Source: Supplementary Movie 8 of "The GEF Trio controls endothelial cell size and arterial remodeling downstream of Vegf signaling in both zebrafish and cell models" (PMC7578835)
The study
The authors ask what sets the diameter of developing arteries in the zebrafish trunk. They alter Vegf signalling and Trio, a protein that activates small Rho GTPases, in embryos and in cultured human endothelial cells.

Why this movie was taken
To look at red blood cells in trunk vessels of a live, anaesthetised embryo about 2 days old that carries two transgenes. One (plgf-musc) makes the Flt1 ligand Plgf in somite muscle; the other (flt1enh:TrioN) makes an N-terminal part of Trio mainly in arterial intersegmental vessels. Movies 1 and 2 film wild-type and plgf-musc embryos. This is a single panel in transmitted light, a single sagittal plane, with no fluorescent marker; grey levels are optical contrast only. Labels mark an arterial intersegmental vessel (aISV), a venous one (vISV) and the dorsal aorta (DA). Anterior is right, dorsal up. 100 frames, stated as 25 frames per second (40 ms exposure); no clock is printed. Scale bar 50 µm.

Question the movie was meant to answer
What, if anything, do red blood cells do in the labelled vessels of this embryo?

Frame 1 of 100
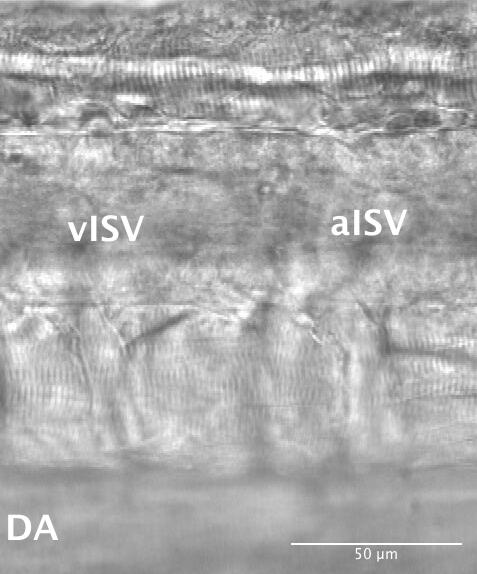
The embryo's trunk circulation is a loop in which the dorsal aorta carries blood tailward, arterial intersegmental vessels take part of it dorsally between the somites, and venous intersegmental vessels return it to the cardinal vein. Heartbeat supplies the pressure. Vessel diameter strongly affects resistance, because the nucleated red cells are nearly as wide as a normal intersegmental lumen.

Flt1 is a decoy receptor that traps Vegfa. Muscle-made Plgf should occupy it and free Vegfa to signal through Kdrl, while the N-terminal part of Trio, which contains its Rac1/RhoG-activating domain, should reshape arterial endothelial cells. The test is whether vessels exposed to both still carry red cells.

The trunk tissue looks intact here, with muscle fibres showing regular sarcomere striations. Beneath each intersegmental label, paired thin lines flank a paler column rising from near the aorta, probably the vessel walls, with roughly 10 µm or more between them. I cannot pick out individual red cells with confidence in either vessel. The aorta is broad and featureless, which could mean that cells are streaking past within the 40 ms exposure or that it lies out of focus. One frame cannot show whether blood is moving, or which way, so perfusion remains open.

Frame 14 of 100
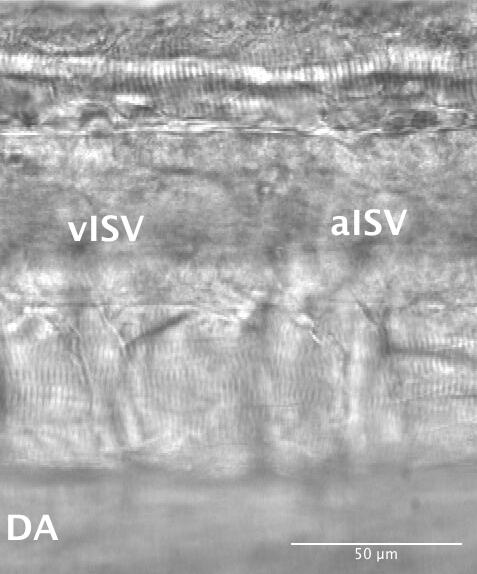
Red cells are passing dorsally through the arterial intersegmental vessel, so its lumen is open. Refractile, cell-sized bodies round its upper bend from about frame 4, one close behind the other, and a third reaches it by frame 10, climbing at roughly 40–80 µm/s; a darker cell rises from the base behind them. Around frame 11 the whole file speeds up together. The leading cells cover about 30 µm by frame 14, near 300 µm/s, and turn posteriorly into a dorsal longitudinal vessel that leads toward the vISV. The sarcomeres hold still, so the tissue is not carrying them.

The aorta is perfused and probably sets this timing. Its blood is patchy in frames 5–10, when the aISV cells are slow, and smooth in frames 11–14, as expected if a pressure pulse smears fast cells within each 40 ms exposure.

A second dorsal vessel, sharper and slightly farther dorsal, carries one slow cell anteriorly by about 13 µm, then back by about 5 µm as the pulse arrives. It may be the opposite-side vessel, since the pair is bilateral at this age (PMC8977097). No cell has yet descended the vISV.

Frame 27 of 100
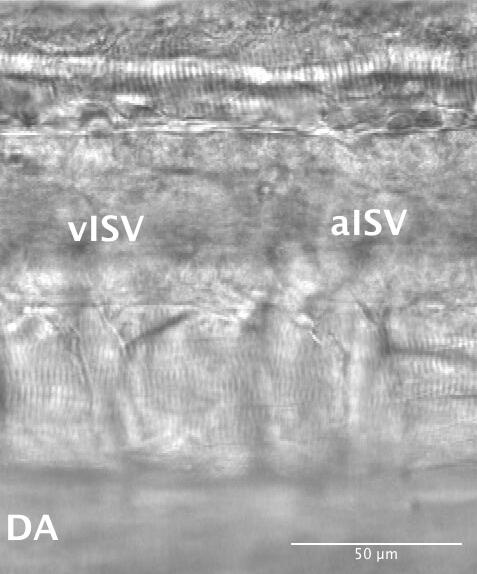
The circuit closes: red cells that climbed the arterial vessel now descend the vISV, so both labelled vessels are perfused. The two leading cells stretch along the dorsal longitudinal vessel, turn ventrally around frames 17–19 and run down the vISV at about 200–270 µm/s. They are faint and out of focus, but they follow one continuous path. Another cell approaches the top of the vISV from its posterior side, at about 60 µm/s.

At the aISV base, three dark cells enter together around frames 16–21 and climb at about 65 µm/s. At first they are staggered across the column rather than strictly in file, so the lumen there is probably wider than one cell. These cells make the mottling seen near frames 18 and 21; from frame 22 they accelerate and stretch. The refractile zigzag beside them never moves, so it is probably wall or a tissue boundary.

Aortic blood is patchy through frame 21 and smoother by frames 22–25, about 12 frames after the previous smooth phase. This fits a heartbeat of roughly 0.5 s that slows and speeds the whole loop.

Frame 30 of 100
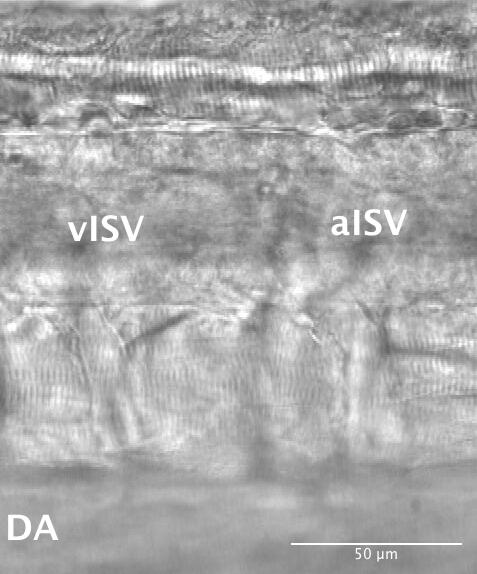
Red cells throughout the loop are slowing after the pressure pulse. In the arterial intersegmental vessel, a cell just below the upper bend climbs only about 5 µm between frames 28 and 30, near 60 µm/s, and a cluster of about three lies just past the bend. A new dark cell with a pale rim appears at the base by frames 29–30, making the paler area on the column's anterior side. Cells also entered the base about 12 frames earlier, so entry is visible in the slow part of successive beats.

Aortic blood tells the same story: the long streak under the roof breaks into shorter pale patches by frames 29 and 30, as expected if red cells travel less far during each exposure. The blurred patches do not give a flow direction.

In the vISV a faint cell continues down from the dorsal vessel at about 200 µm/s. The sharper stripes at the vISV's lower end may come from focus or tissue displacement, but perfusion no longer depends on them.

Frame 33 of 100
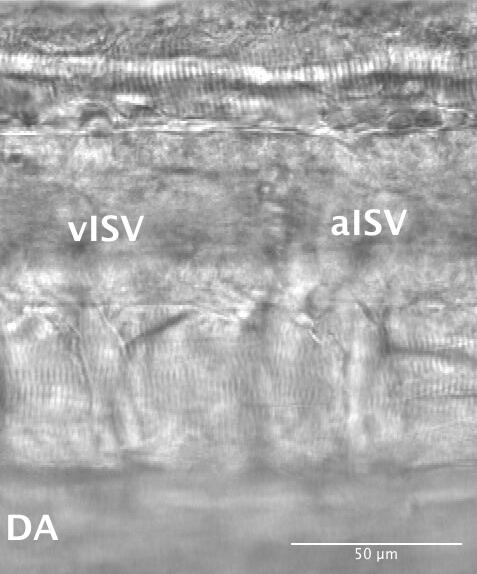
The slow part of the heartbeat continues, and red cells stay separated enough to follow in both labelled vessels. In the arterial intersegmental vessel, the rounded outline at the upper bend is a cell that has climbed from just below it, about 5 µm since frame 30, near 40 µm/s. Past the bend, a cluster of about three cells moves dorsally and posteriorly, its foremost member at about 110 µm/s. The dark cell at the base creeps up by a few micrometres, so the vessel holds at least five cells at once.

The vISV carries a cell ventrally by about 20 µm over these 120 ms, roughly 170 µm/s. It becomes clearest near the level of the dorsal edge of the notochord.

Aortic contrast remains high, although pale patches join into a longer band under the roof by frames 32 and 33. Cell spacing or depth could produce such a band, so single streaks time the beat less well than overall contrast does.

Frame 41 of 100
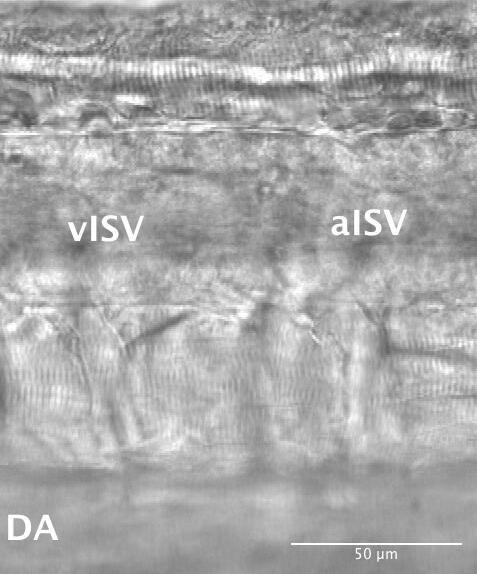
A new pressure pulse sweeps the loop clear between about frames 34 and 38. In the arterial intersegmental vessel, the banded bodies dorsal to the upper bend are red cells; they stretch into streaks, run posteriorly along the dorsal longitudinal vessel and are gone from the aISV by about frame 37. The fixed rings nearby stay in place. The dark cell at the base is driven from near the aorta to the bend in about four frames, near 275 µm/s. It is the refractile, striped body seen at the bend at frame 38, and it then slows to about 60 µm/s. Another dark cell enters the base by frames 39–41. This gives direction directly: away from the aorta.

The vISV receives the same cells. One leaves its lower end by frame 36, and from frame 38 several more turn down into it at about 200 µm/s, partly merged into one streak.

Aortic blood is smooth around frames 35–38 and patchy again by frames 40–41, as the flow slows. That is again about 12 frames after the previous beat.

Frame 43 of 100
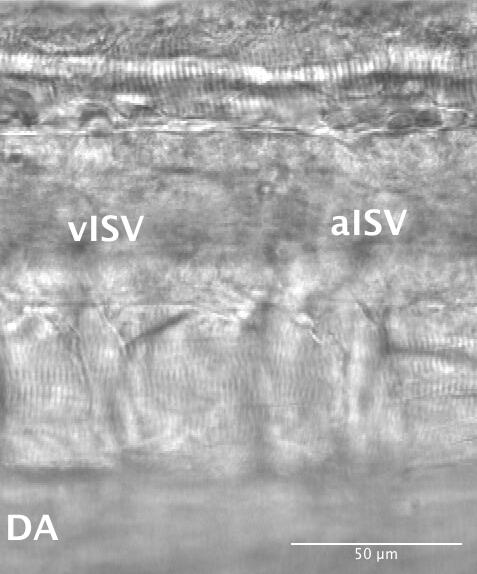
The loop is in the slow part of the heartbeat rather than receiving a new pulse. In the arterial intersegmental vessel, the greyer oval at the base is a red cell that climbs about 6 µm in 80 ms, near 75 µm/s, parting the pale stripe into two as it passes; a second dark cell lies closer to the aorta behind it. Farther up, a cell beyond the bend moves dorsally at about 80 µm/s. Neighbouring sarcomeres do not shift with either, so tissue movement does not explain them. Cells also entered the base about 12 and 24 frames earlier, fitting one group per beat.

Two or three red cells are descending the vISV at about 200 µm/s, with another turning into it from the dorsal longitudinal vessel.

The streaks in the aortic blood change shape while its overall patchiness stays high, as expected of cells moving slowly enough to avoid smearing. The dark band under the roof probably reflects small wall movement or focus.

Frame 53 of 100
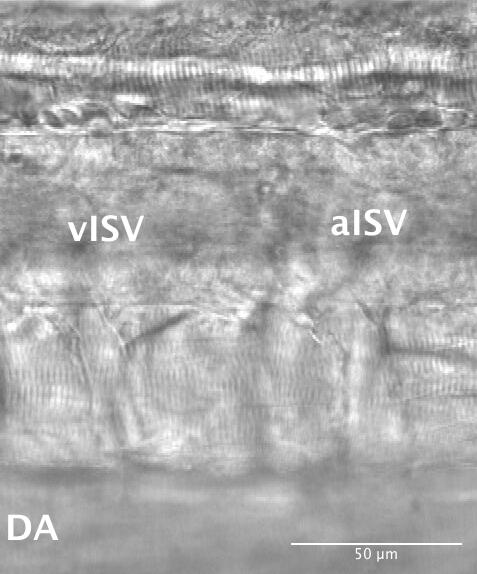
Red cells complete the whole trip from artery to vein within about a second. The cell that left the aISV base near frame 34 passes the upper bend, is swept along the dorsal longitudinal vessel by the pulse of about frames 46–49 at up to 300–400 µm/s, and is turning into the vISV by frame 53. Ahead of it, two dark cells stand clear in the lower vISV at frame 46 and continue ventrally toward the cardinal vein. The oval at the aISV base has gone from there because it climbed, first slowly and then with the same pulse. By frames 50–53 the file at the upper bend is slow again, near 50 µm/s.

A second, sharper dorsal vessel carries two banded cells anteriorly. They emerge at the posterior edge of the field and advance about 8 µm from frame 47 to 53, fastest at the start and slowing to about 20 µm/s, while the muscle just dorsal to them holds still. They are not the cells arriving from the labelled aISV.

Aortic blood is smooth around frames 47–49 and patchy afterwards, another beat of about 12 frames.

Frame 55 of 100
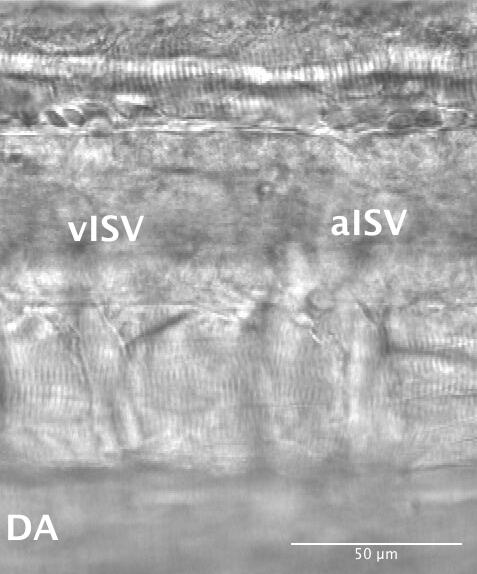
The loop is again in its slow phase, and red cells are spread along it one behind another. In the arterial intersegmental vessel, the rounded outline about 6–7 µm across at the upper bend is the hindmost of three cells. It creeps at about 30–40 µm/s, the next moves at about 75 µm/s and the third, well past the bend, at about 100 µm/s. The refractile zigzag stays still.

One bright cell that has crossed the dorsal longitudinal vessel descends the upper vISV by about 12 µm in 80 ms, near 160 µm/s, so the vein keeps draining between pulses.

The banded pair in the second dorsal vessel almost stalls, advancing only about 0.7 µm, or roughly 10 µm/s, although cells in the labelled vessels keep moving. Low driving pressure along that segment could explain this. The dark ovals farther anteriorly, above the aISV, keep their place and are probably fixed tissue.

Aortic patches brighten and fade but remain distinct, as expected between pressure pulses.

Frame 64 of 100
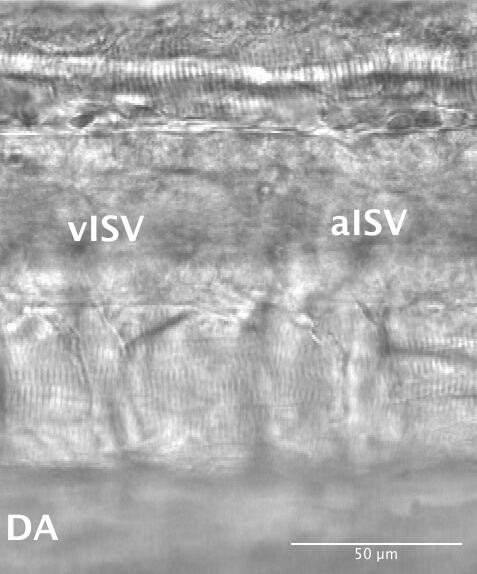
A pressure pulse from about frame 58 moves every red cell in the loop onward. In the arterial intersegmental vessel, the rounded cell at the upper bend is slow until frame 57 and then leaves dorsally and posteriorly; by frame 64 it is on its way along the dorsal longitudinal vessel. The cells ahead of it reach the top of the vISV by frames 62–64 and turn ventrally. Two adjoining dark cells enter at the aISV base around frame 60 and climb about 25 µm by frame 64, slowing as the pulse passes; they make the greyer oval lower in the column.

The vISV cell seen earlier reaches the lower part of that vessel by frame 60, averaging about 200 µm/s.

In the second dorsal vessel, the banded pair barely moves through frame 58, then advances: the hind cell gains about 8 µm by frame 64, while the front one brightens and draws farther ahead. At the anterior edge of the field a cell enters the dorsal longitudinal vessel, heading posteriorly.

The aortic blood is smooth around frames 58–61, then patchy again.

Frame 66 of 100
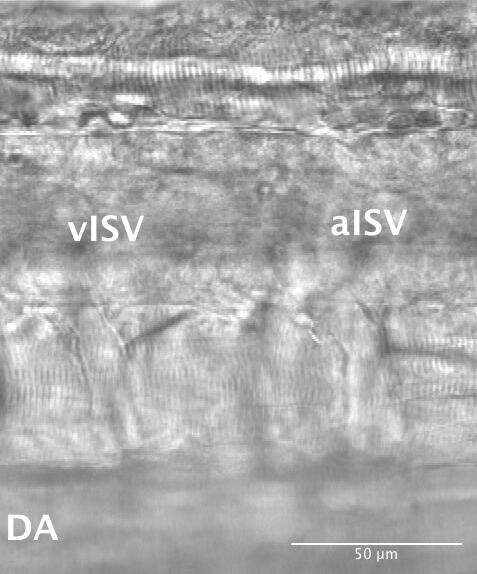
The loop is slowing after the pulse, with red cells moving in the labelled artery, the dorsal link and the vein together. At the aISV base, two adjoining dark cells climb about 5 µm in 80 ms, near 60 µm/s, stretching the interrupted pale stripe beside them; another dark cell follows at the base. A cell in the dorsal longitudinal vessel moves posteriorly at about 190 µm/s, and cells descending the vISV keep a similar pace. Flow is therefore continuous through the loop even between pressure peaks.

The aortic blood stays patchy and the grey zone at its roof shifts locally. This fits slow cells and small wall or focus changes rather than a fresh pulse.

A bright cell enters from the anterior side, in the dorsal longitudinal vessel, and moves posteriorly by about 6 µm, near 75 µm/s. In the second, more dorsal vessel the front cell of the pair advances anteriorly by about 3 µm, near 40 µm/s, and its bright outline replaces the banded one as it turns or changes focus.

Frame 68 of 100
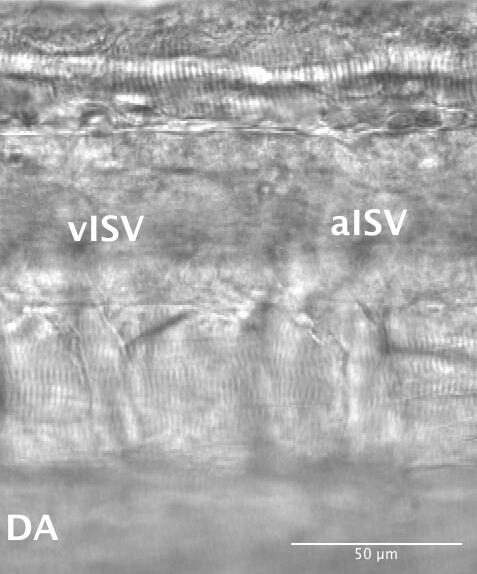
Red cells are still drifting through the loop late in the slow phase. At the aISV, the adjoining dark cells near the middle of the column climb at only about 35 µm/s. In the dorsal longitudinal vessel another cell nears the vISV at about 200 µm/s, and two descend the vISV itself at a similar speed, so venous return continues while the arterial side is slow.

The small bright patch dorsal and anterior to the aISV label is a red cell in the anterior part of the dorsal longitudinal vessel. It is visible throughout the interval, brightest in frame 68, and moves posteriorly by about 6–7 µm in 80 ms, near 80 µm/s, toward the top of the aISV. Blood from a neighbouring segment is therefore approaching the same path.

In the second, more dorsal vessel the front cell advances anteriorly by about 4 µm, near 50 µm/s, even as its banded outline fades; rotation or focus explains the fading. Aortic streaks soften slightly, but the tissue beside the roof remains strongly mottled, so the next pulse has not clearly arrived.

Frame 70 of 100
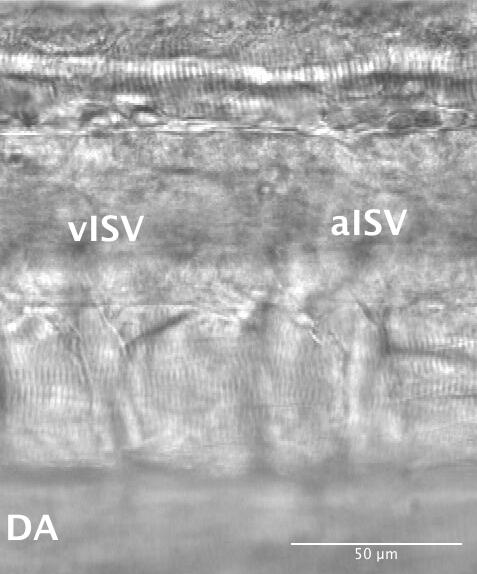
The next pressure pulse is reaching the trunk: aortic blood smooths under its roof between frames 68 and 70, and the file of red cells in the arterial intersegmental vessel begins to stretch and speed up toward the bend. This is about 12 frames after the previous smoothing, as the heartbeat predicts.

The dark stripe that deepens along the lower vISV is best read as a red cell on its way to the cardinal vein. Cells descend into this stretch from higher in the same vessel, at about 200–275 µm/s, and smear lengthwise within one exposure. Wall or focus change near the roof may add to the contrast.

The bright cell dorsal to the aISV label has not vanished at frame 69; it moves on posteriorly by about 11 µm in 80 ms, near 130 µm/s, as the pulse arrives.

In the second, more dorsal vessel both cells advance anteriorly by about 3–4 µm, near 40 µm/s. Their changing bands probably reflect rotation or focus.

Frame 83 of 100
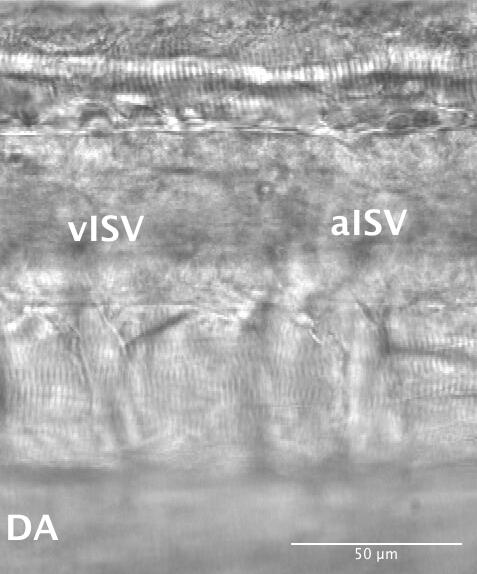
Red cells now form a long file through the loop. After the pulse of about frames 70–73, cells bunch from the upper bend of the aISV along the dorsal longitudinal vessel, and by frame 80 about seven are visible at once, spaced one to two cell lengths apart. Those at the bend creep at about 40 µm/s while those farther along run at about 150 µm/s. The cell that came from the anterior side meets this file above the aISV around frame 78 and turns posteriorly with it, so both streams drain toward the vISV. The bright body beside the fixed rings at frame 79 belongs to this traffic. At the aISV base a new dark cell climbs about 15 µm between frames 74 and 81.

The vISV passes its last cells by about frame 75 and then is briefly empty, until the next pulse at frames 82–83 smears the file and drives its head into the vein.

In the second, more dorsal vessel the pair advances about 16 µm anteriorly, then stops and slips back slightly as that pulse arrives, so the same pulse does not push it forward. Aortic blood is patchy until about frame 80, then smooths.

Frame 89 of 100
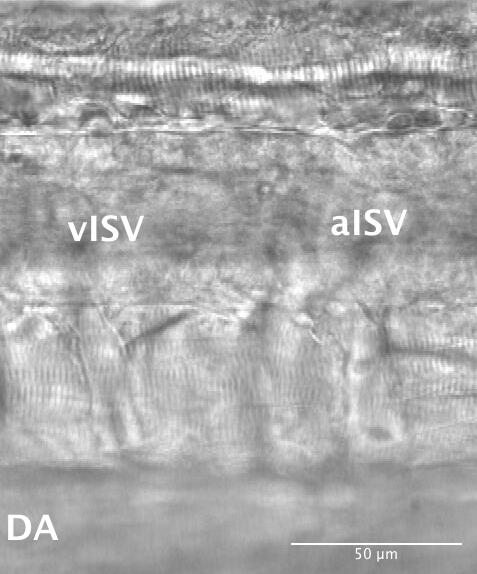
A pressure pulse carries a file of red cells over the dorsal longitudinal vessel and down the vISV, then flow slows. In frames 83–85 the aorta looks smooth because its cells are fast, and the cells in the aISV and dorsal vessel smear into streaks; they have not stopped. Leading cells turn into the vISV and descend at about 200–400 µm/s, reaching its lower part by frames 88–89, with more cells behind them.

From frame 87 the arterial file is slow enough to resolve. A dark oval about 7 µm long moves away from the aorta at the aISV base by nearly 4 µm to frame 89, roughly 45 µm/s. A second dark cell rises midway along the column, and a pale rounded one rounds the upper bend by about 5 µm. Another lies farther dorsally. Sarcomeres and the refractile zigzag hold still.

In the second, more dorsal vessel the bright-edged pair stays still until about frame 85, then resumes its anterior movement by about 4–5 µm. It moves best after the pulse has passed, so its timing differs from that of the labelled loop.

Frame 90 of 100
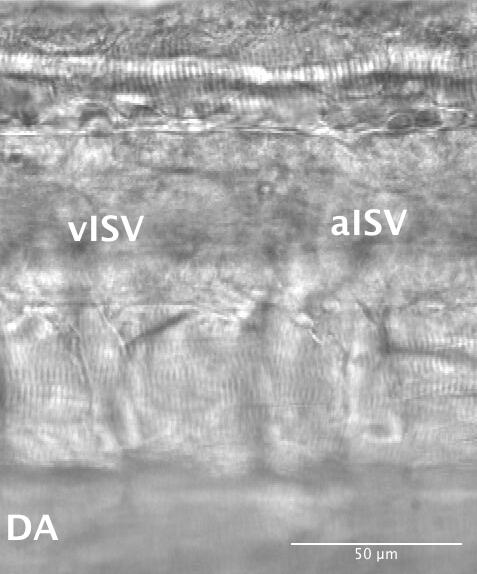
Red cells are still moving dorsally through the arterial intersegmental vessel, although 40 ms adds only a small step. The dark oval at its base becomes a greyer centre within a pale rim and sits about 1–2 µm farther from the aorta, near 35–45 µm/s. The pale body at the upper bend shifts posteriorly by about 1 µm, the indentation midway along the column also lies slightly farther dorsally, and a fourth cell past the bend advances about 2 µm. The refractile zigzag and sarcomeres stay put, so cells rather than tissue are moving, with rotation or focus probably altering the oval's contrast.

In the upper vISV a cell descends about 8 µm in the same 40 ms, near 200 µm/s, and others wait their turn along the dorsal longitudinal vessel. The venous end of the loop is therefore flowing faster than the arterial base at this moment.

The aortic blood is strongly patchy, as in the slow part of earlier beats, so the longer streak under its roof does not mean that flow has quickened.

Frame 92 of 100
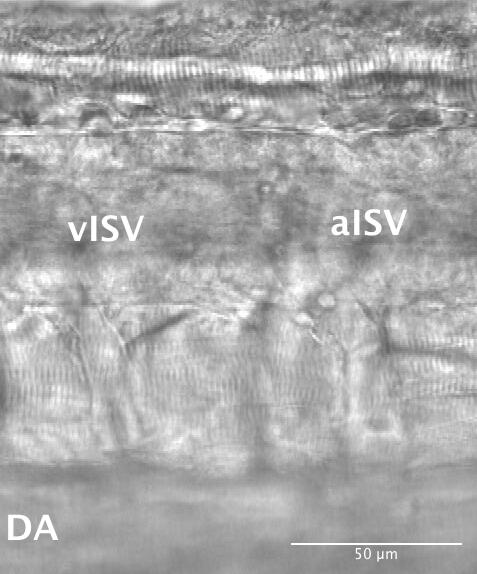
Red cells continue dorsally through the arterial intersegmental vessel in file, slowing toward the end of the heartbeat's slow phase. The oval at its base, the indentation midway along the column and the rounded body at the upper bend shift by about 2–3 µm in 80 ms, near 30 µm/s, compared with about 45 µm/s up to frame 89. The first two move away from the aorta, while the third follows the bend posteriorly and dorsally. Such similar steps suit cells pushed along one vessel, and the zigzag and sarcomeres stay put. The upper body also brightens into a ring with a greyer centre, probably by entering focus.

The vISV slows as well. Two cells close together descend its upper part at about 160 µm/s to frame 91 and then at only about 45 µm/s, while others follow from the dorsal longitudinal vessel. Aortic blood stays patchy.

In the second, more dorsal vessel the front cell becomes clear by frame 92 and advances anteriorly by about 3 µm, near 40 µm/s, while the one behind lags at about 10 µm/s, so they are separating.

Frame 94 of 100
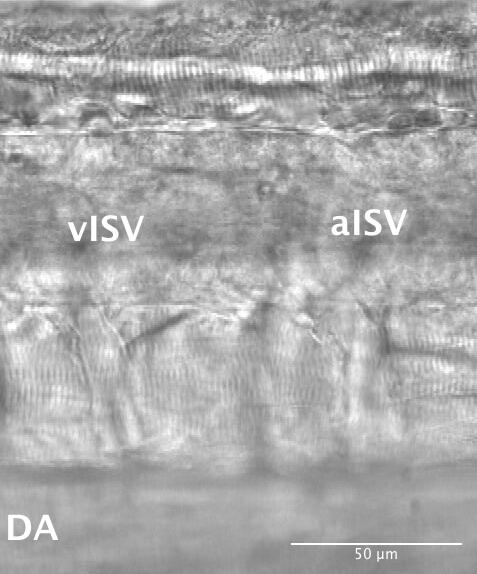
The next pressure pulse is arriving. Aortic blood changes from patchy to smooth at frames 93–94, about 12 frames after the last such change, and red cells in the arterial intersegmental vessel start to move faster. The body at the upper bend and the cell past it gain about 4 and 8 µm over the interval, the dark cell midway along the column leaves it, and the oval at the base blurs as it sets off. The file breaks up because its cells accelerate, with focus change adding to the dimming.

The rounded outline in the upper vISV at frame 93 is part of a close pair of red cells descending from the dorsal longitudinal vessel. It is nearly halted at frames 92–93 and moves down again by frame 94. More cells lie behind it.

In the second, more dorsal vessel the bright front cell elongates and moves anteriorly by about 3–4 µm in 80 ms, near 45 µm/s, and the cell behind keeps pace, while the muscle just dorsal to them holds still. Both are quicker than the hind cell was just before, but they remain much slower than cells in the labelled loop.

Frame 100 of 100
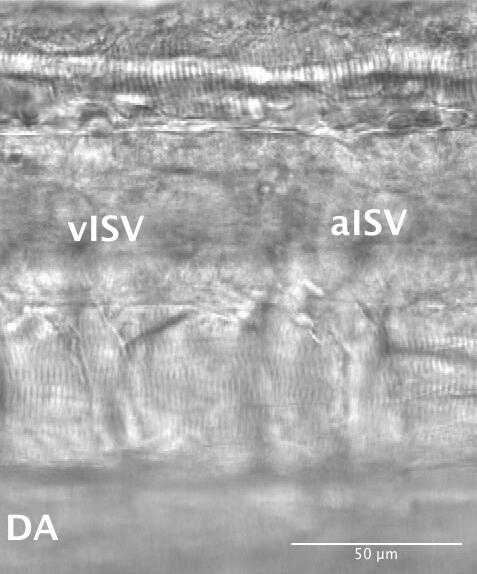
One more pulse drives red cells round the loop, and both labelled vessels stay perfused to the end of the movie. In frames 94–96 cells in the arterial intersegmental vessel stretch and race dorsally at about 250 µm/s, then slow. A bright rod about 6–7 µm long is clear at the upper bend from frame 97–98 and moves posteriorly and dorsally by about 3 µm to frame 100, near 40 µm/s, with dark cells following below it and two others already beyond the bend. The zigzag beside it stays put. It is probably a flattened red cell seen edge-on.

The close pair in the vISV is swept ventrally by frames 95–96 as dark streaks, and further cells descend through frames 97–99. Blood leaving the aorta by the aISV therefore returns by the vISV.

In the second, more dorsal vessel the front cell advances about 10 µm anteriorly, near 40 µm/s, and the next one follows slightly faster. Distinct aortic patches return by frame 100, completing the cycle of roughly half a second. Attributing any of this to TrioN needs the comparison embryos.

